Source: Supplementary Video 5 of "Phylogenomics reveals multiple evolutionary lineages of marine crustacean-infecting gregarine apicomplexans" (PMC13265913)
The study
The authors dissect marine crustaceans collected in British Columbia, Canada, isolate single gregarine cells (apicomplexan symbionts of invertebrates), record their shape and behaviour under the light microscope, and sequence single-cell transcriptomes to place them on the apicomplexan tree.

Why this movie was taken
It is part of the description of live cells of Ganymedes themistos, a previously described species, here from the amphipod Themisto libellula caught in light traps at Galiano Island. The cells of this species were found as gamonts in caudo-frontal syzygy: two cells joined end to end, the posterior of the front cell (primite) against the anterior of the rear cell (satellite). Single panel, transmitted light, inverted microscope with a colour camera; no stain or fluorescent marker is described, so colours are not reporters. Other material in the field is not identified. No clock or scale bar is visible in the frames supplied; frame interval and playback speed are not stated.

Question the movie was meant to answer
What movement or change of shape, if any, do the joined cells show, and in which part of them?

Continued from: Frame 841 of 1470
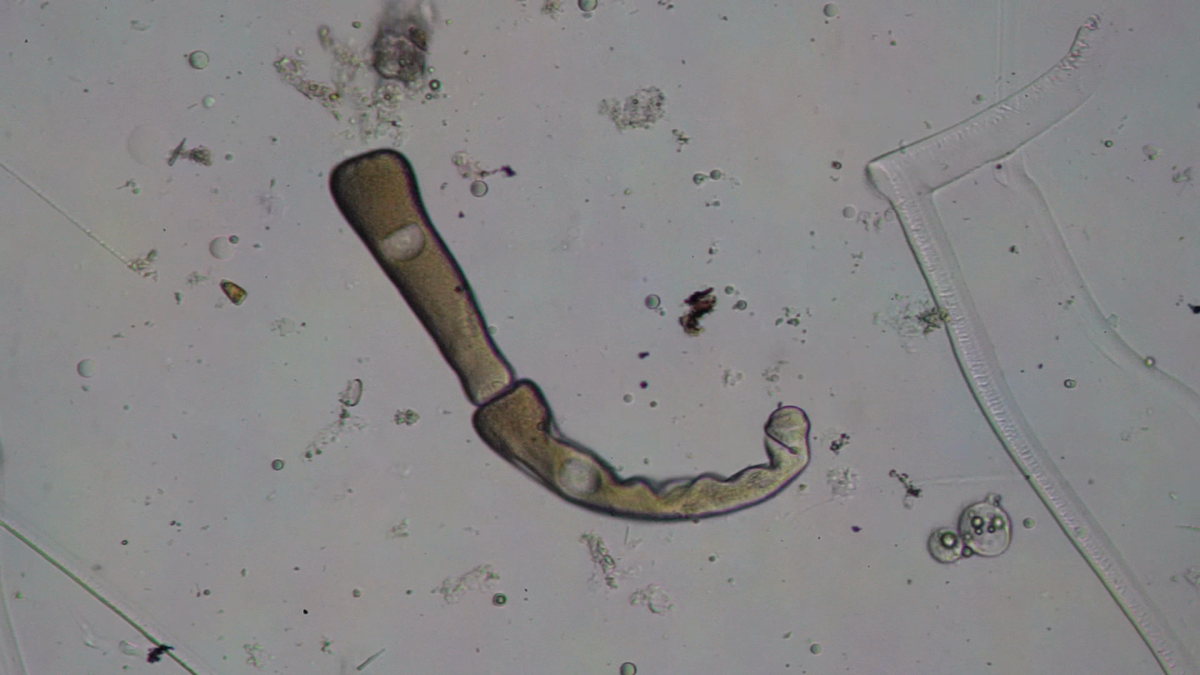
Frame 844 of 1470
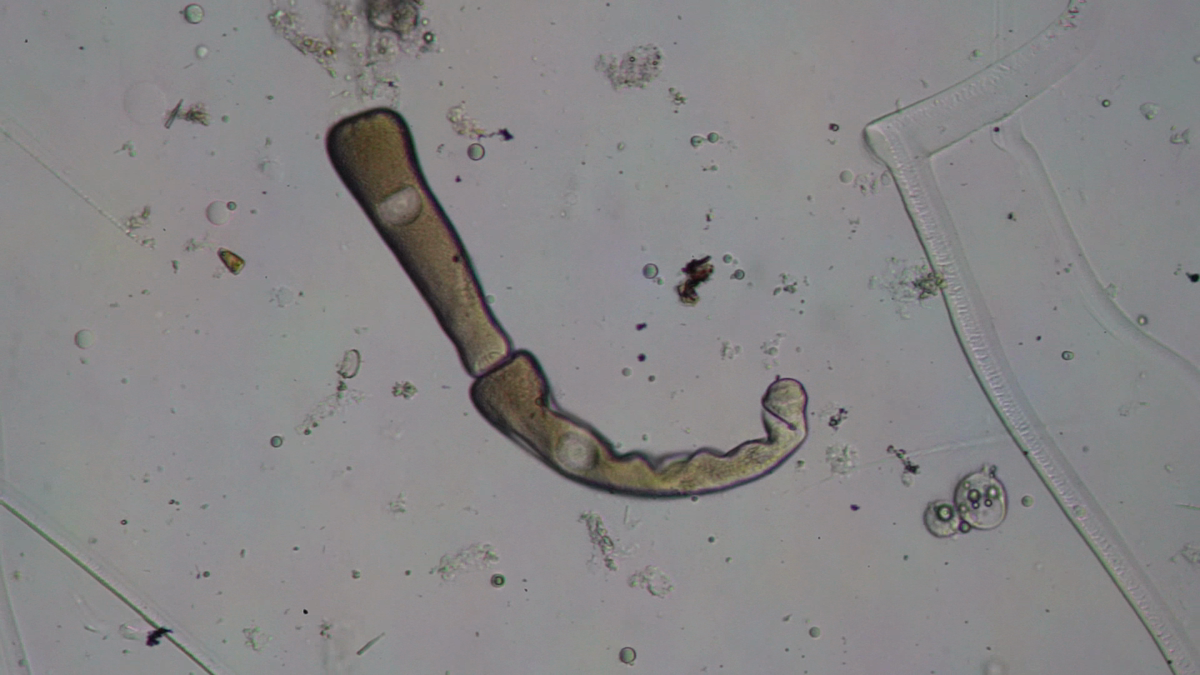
The pair shows no travel or active shape change in this very short interval. Both cells shift with the debris at their own level, so the stage is still moving. The satellite appears about 4% longer, but the debris field is stretched to the same degree. This is image distortion, the opposite of the compression just before frame 838, and not elongation of the cell.

The primite keeps its bend, its scalloped concave flank and its hooked front. The crease between neck and epimerite looks sharper, but without any closing of the hook, so focus explains it better than contraction. Cortical tension or a fixed pellicle could still maintain this shape.

At the junction, the satellite's front shows a pale rim with fine curved lines just behind the boundary, probably pellicle folding or granule-poor cytoplasm where the membranes attach to the primite's rear. A faint rounder zone inside the primite's nucleus may be its nucleolus, though this is tentative.

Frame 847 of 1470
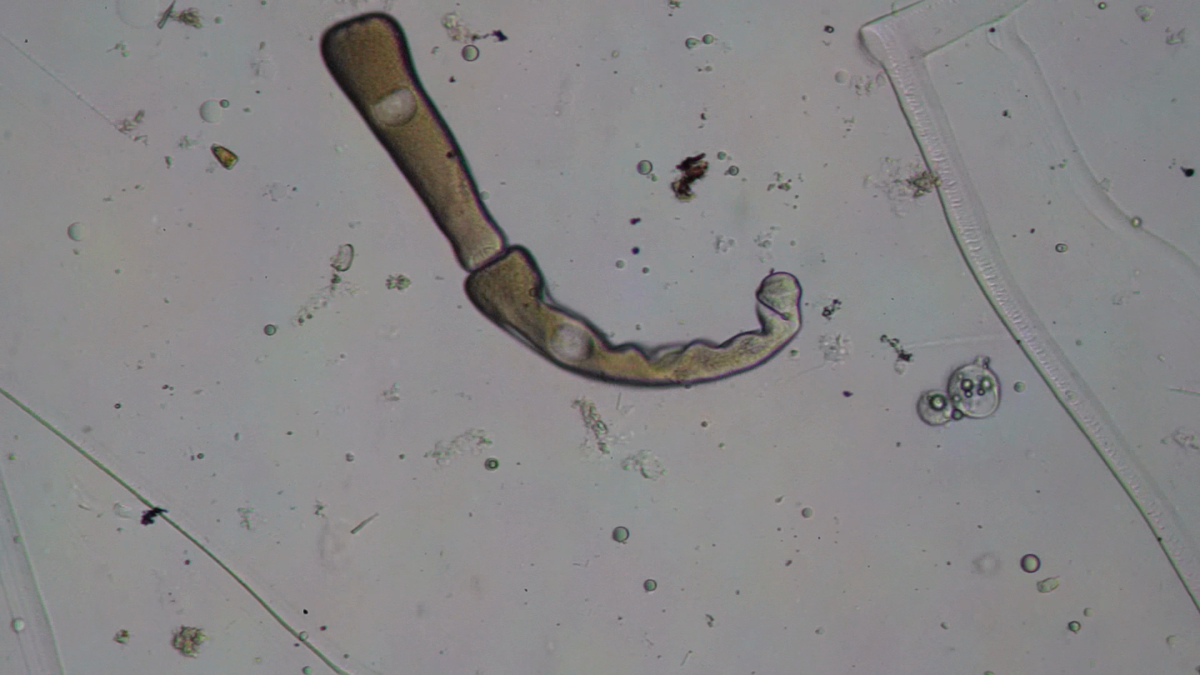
The pair shows no measurable travel or active change of shape over these few frames. Both cells and the debris beside them move together as the stage shifts. The satellite looks about 4% shorter, but the debris field is compressed to the same degree, so this is image distortion reversing the stretch just before it, and not contraction.

The primite keeps its bend, its scalloped concave flank and its hooked front, with the epimerite neither curling in nor springing out. The interval is too brief to show whether cortical tension or a mechanically set pellicle holds that shape, or whether slow gliding has paused.

The fine curved lines in the satellite's pale front rim keep their place against the junction as the cells shift, so they probably belong to the attachment zone, as pellicle folds or granule-poor cytoplasm. The rounder zone in the primite's nucleus is now too indistinct to strengthen the nucleolus reading.

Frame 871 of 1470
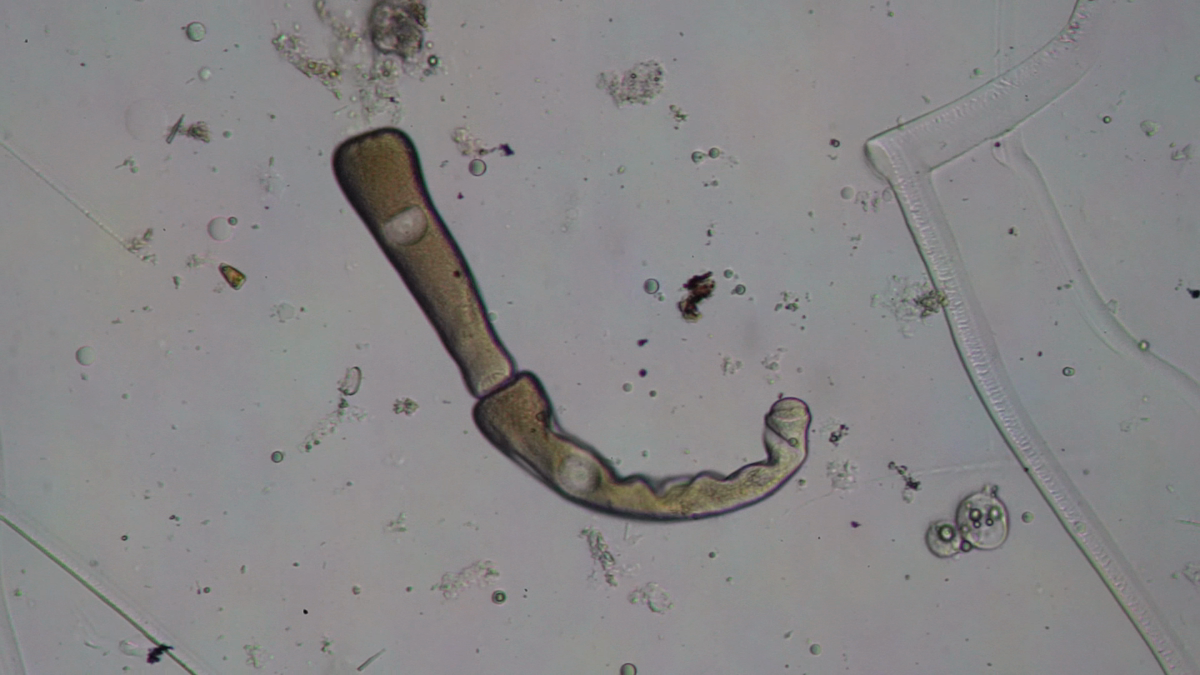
The pair keeps its shape and shows at most a faint primite-first creep. Against debris at their own level, the satellite and the primite's rear half advance by about 1% of the satellite's length, near the limit of measurement. The rest of the displacement is the stage moving, and the satellite's apparent 4–5% lengthening is shared by the debris, so it is image distortion and not extension.

With the satellite's rear back in view, the debris clump still lies just behind it, with wispy material reaching toward the cell. This fits the mucus tether suggested earlier, though host gut residue stuck to the pellicle, or a strand pulling or restraining the pair, would look similar.

The junction holds, and the primite keeps its bend, scalloped concave flank and hooked front, neither curling nor relaxing. That persistence suits a mechanically set pellicle or steady cortical tension, but the interval cannot separate them.

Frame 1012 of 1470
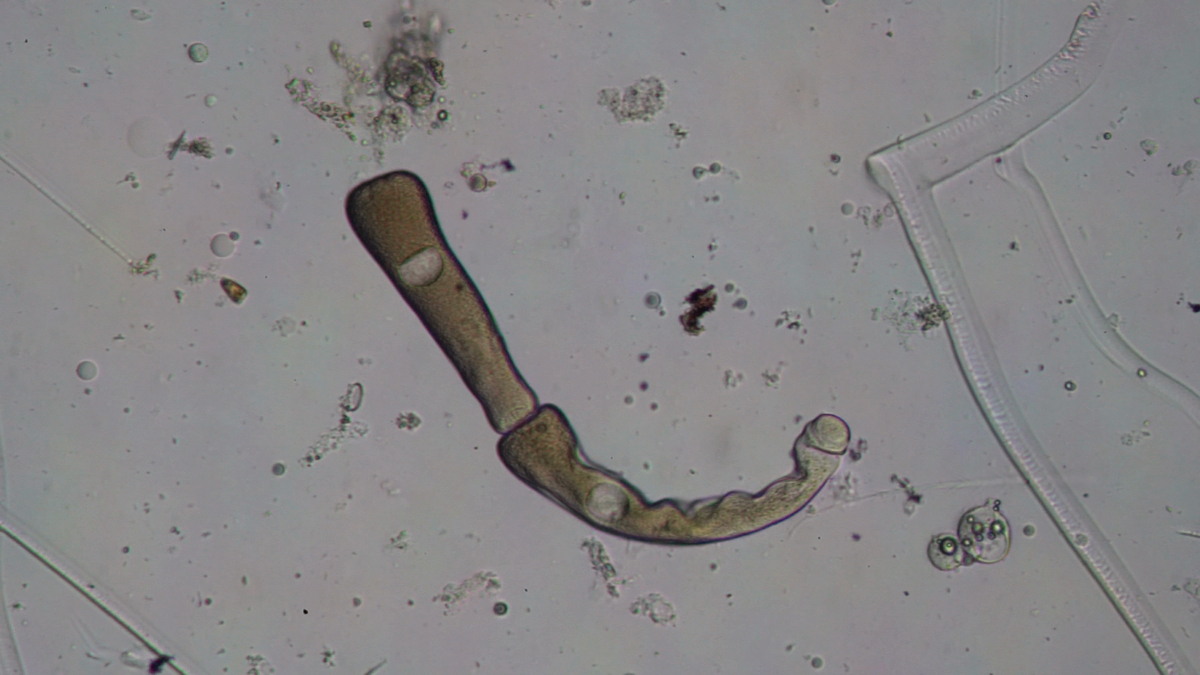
The pair resumes clear primite-first travel, advancing by about a tenth of the satellite's length against fixed debris. The pace is uneven: brisk to about frame 960, then a brief near-stop to about frame 980, then slower travel. The satellite follows nearly along its own axis, the primite's nucleus advances obliquely and the pair turns about 2–3 degrees, so gliding along a curved path again fits both cells behind the hook. Small dark particles stay fixed as both cells slide past them, which excludes bulk flow but not an outside pull. The clump behind the satellite follows closely, consistent with a mucus tether.

The primite's front changes shape mainly in the second half: its hook opens and the epimerite swings outward, lengthening the distance from junction to epimerite by about 4%. The epimerite keeps swinging during the near-stop, at several times the speed of the rest of the pair, so the body's advance and drag do not drive it. Cortical relaxation, contraction of the opposite flank or elastic recoil could. This reverses the earlier inward curl, so that bend was not permanently set. The satellite's length, the junction and the primite's main bend hold.

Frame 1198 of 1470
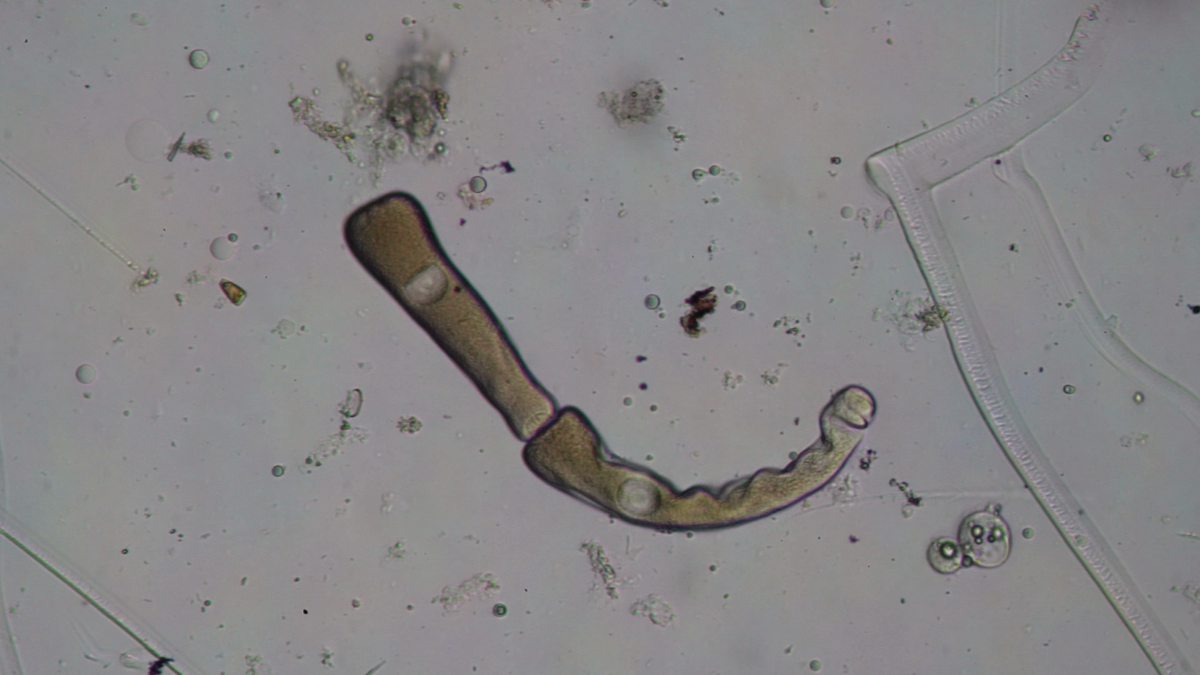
The pair keeps travelling primite-first, but in a burst that fades. Most of the primite nucleus's advance, about an eighth of the satellite's length, comes in the first half, and both cells then slow to a creep. They turn together by roughly 6–7 degrees around a point on the bend's concave side, the satellite's rear advancing less than the epimerite. This fits traction along a fixed arc, probably with adhesion or motor force varying over time, although an uneven pull on a stiff pair would look alike. Nearby dark particles, including one overlapping the satellite, stay fixed as the cells pass, while the clump behind follows.

The earlier opening of the primite's hook neither reverses nor goes much further: the distance from junction to epimerite holds within about 1%. The neck behind the epimerite looks more deeply notched and its folds sharper, perhaps from local cortical bending, but focus has changed too. The satellite swings without bending or shortening, so turning needs no visible body wave.

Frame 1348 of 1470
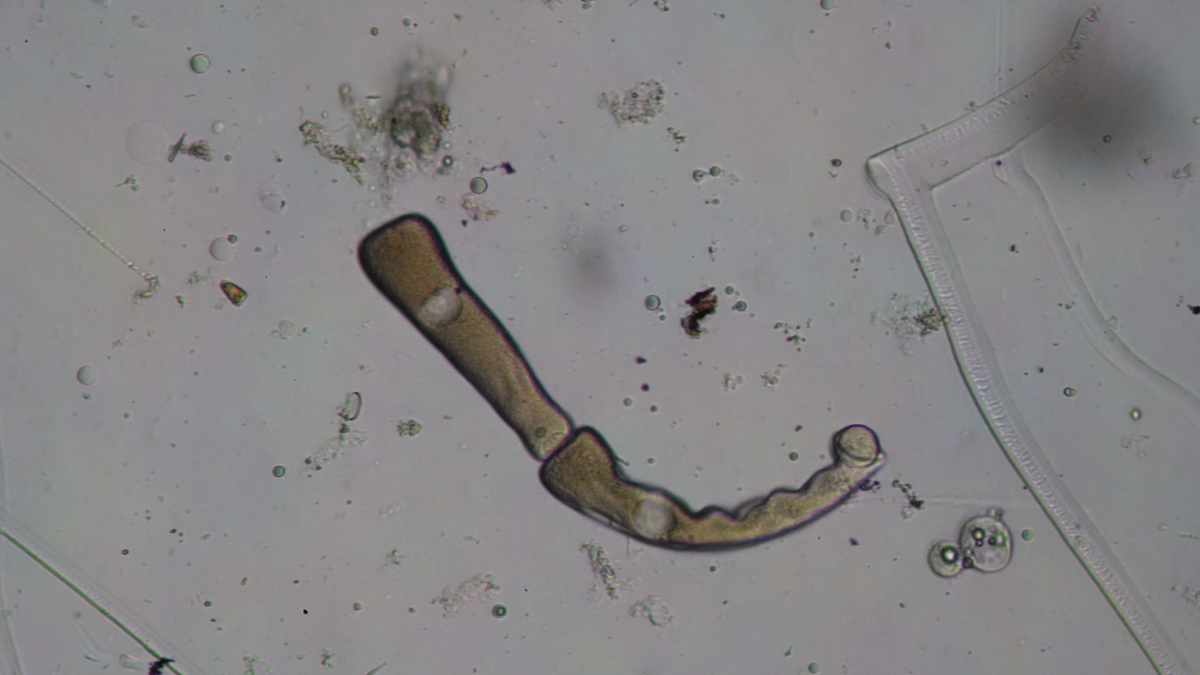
The pair stays nearly stalled for the first third of the interval, then picks up speed primite-first, advancing by roughly a tenth of the satellite's length. The satellite follows along its own axis with less than a degree of turn, so the fixed-arc rotation of the last interval does not persist. In-focus particles stay put, including the one the satellite's nucleus now reaches. Blurred shadows drift steadily even during the stall, so fluid motion above the surface does not match the stop-and-go pace. Varying adhesion or motor force fits better, though an uneven pull remains possible.

The epimerite moves before the body does. From about frame 1234, while the cells barely advance, the deep notch on the outer side of the neck disappears and the rounded epimerite settles into a cap. It is then drawn backward, opposite to its own pointing direction and faster than the body travels, ending about 4% closer to the junction with a corner at the neck's outer edge. That corner forms clear of the small debris cluster beside the flank. A retraction that begins during the stall suggests cortical contraction of the neck more than drag, though elastic recoil remains possible. The satellite and the primite's main bend keep their shape.

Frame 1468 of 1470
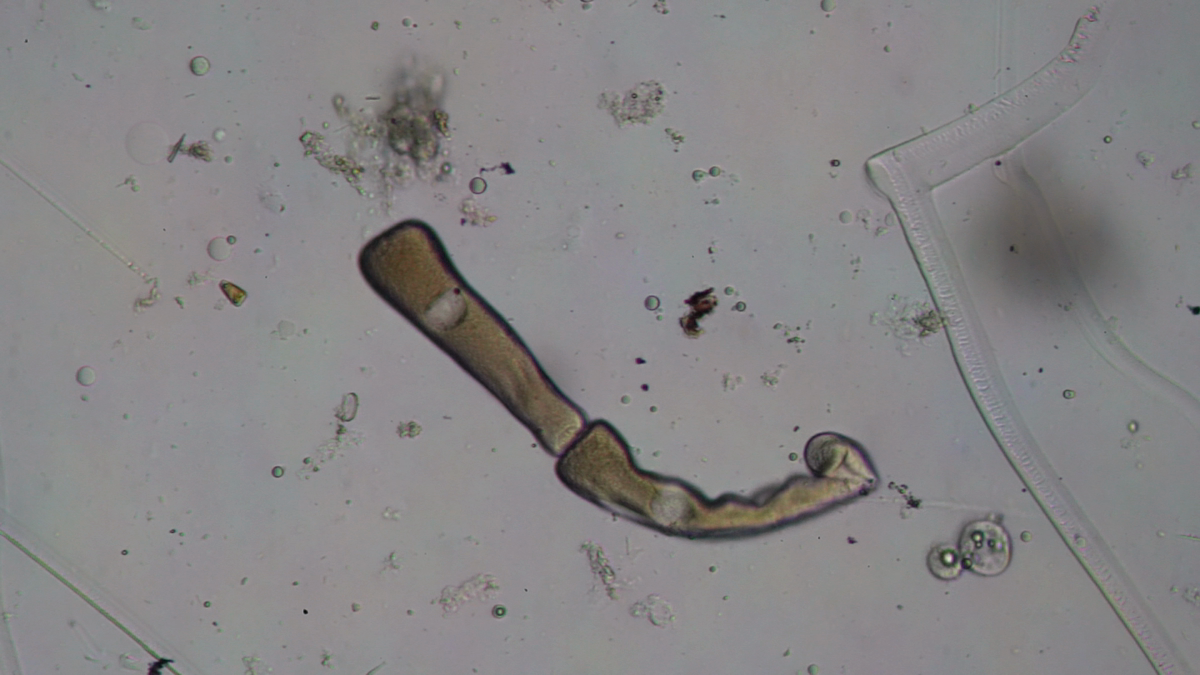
The primite folds its front back strongly, the largest shape change so far. The neck sharpens into a pointed corner and the rounded epimerite curls back along the concave flank, ending roughly 12% closer to the junction. The folding proceeds throughout and is fastest at the end: from about frame 1438 the cells' advance almost stops, yet the epimerite is carried backward several times faster than anything else in the pair. Compression by an advancing body therefore cannot explain this last stage. The corner touches only a small, loose debris cluster that it pushes aside; the larger fixed cluster ahead is not reached. Active contraction of the neck fits best, though release of stored tension is not excluded.

Before that stop the pair still moves primite-first and mainly pivots: the primite's nucleus advances about 8% of the satellite's length while the satellite's rear moves less than half as far and both cells turn about 3–4 degrees. In-focus particles stay fixed, and blurred shadows drift in a different direction from the nucleus, so flow does not explain the advance. Traction near the primite's rear half would fit, although a pull remains possible. The primite's main bend holds to within a degree or so, the satellite keeps its length and the junction holds, so the change is confined to the neck and epimerite.

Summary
Two gamonts stay joined end to end and creep with the curved cell leading. I read the leader as the primite: its free end carries a rounded, collared knob on a pale neck, which fits the epimerite that the study lists as this movie's subject. The straighter cell following is the satellite. Against fixed debris the primite's nucleus travels about one satellite length and the pair turns about 35 degrees by frame 1468.

Travel is intermittent: near-stops around frames 285, 415–430, 960–980, 1234–1250 and after 1438, with faster stretches between, notably before 202, 445–550 and 680–760. No bending wave accompanies it. Actin-myosin gliding is the likeliest motor: in *Gregarina* pairs an active primite leads, the satellite follows passively, and gliding is discontinuous [PMC3849649]. An outside pull is not excluded.

The satellite keeps its length and nearly straight shape, and the primite's main bend stays within a few degrees throughout. Shape change is confined to the primite's neck and epimerite. They kink and unfold (142–202), curl inward (556–820), open (by 1012) and fold sharply back (from about 1234 to 1468). Apparent length changes around 838–871 were image distortion during stage movement.

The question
The movie answers this: the joined cells glide slowly and turn, and the part that changes shape is the primite's front, the neck and epimerite. Reversal is shown by the hook forming (724, 820) and reopening (1012). The strongest change is the epimerite folding back, its distance from the junction falling by about 16% between 1234 and 1468. The satellite, the junction and the rest of the primite show no clear bending or contraction.

Active contraction is the best reading. The epimerite swings while the body is nearly stopped (960–980, 1234–1250, 1438–1468), and the final fold starts clear of debris. Elastic recoil is not excluded, and the inward curl of 556–820, when the body was advancing, could also be drag. The movie does not identify the motor. Speed cannot be given without time and scale.

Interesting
1. The epimerite moves independently of gliding, and in both directions. It may be probing for something to hold, or bending as the front part of *Gregarina polymorpha* does at barriers [PMC3849649]. The independence is clear; the purpose is a guess. Filming epimerites near host gut tissue and on bare glass would test it.

2. A debris clump follows the satellite's rear, sometimes lagging, while nearby particles stay put (frames 1–1468). The coupling is fairly certain; a shed mucus tether is a guess, and host residue could do the same. Lectin staining and cutting the connection would show its nature and whether it affects motion.

3. Flexibility is local: the pale, granule-poor neck folds, while the granule-packed satellite and the curved body of the primite stay stiff. In *Gregarina*, bending species have rib-like cortical fibres (myonemes) that were not found in a stiff one [PMC3849649]; whether this neck has them is unknown. Comparing many pairs, staining actin and storage carbohydrate, electron microscopy of the neck, and reversible actin inhibitors would separate active bending from recoil.

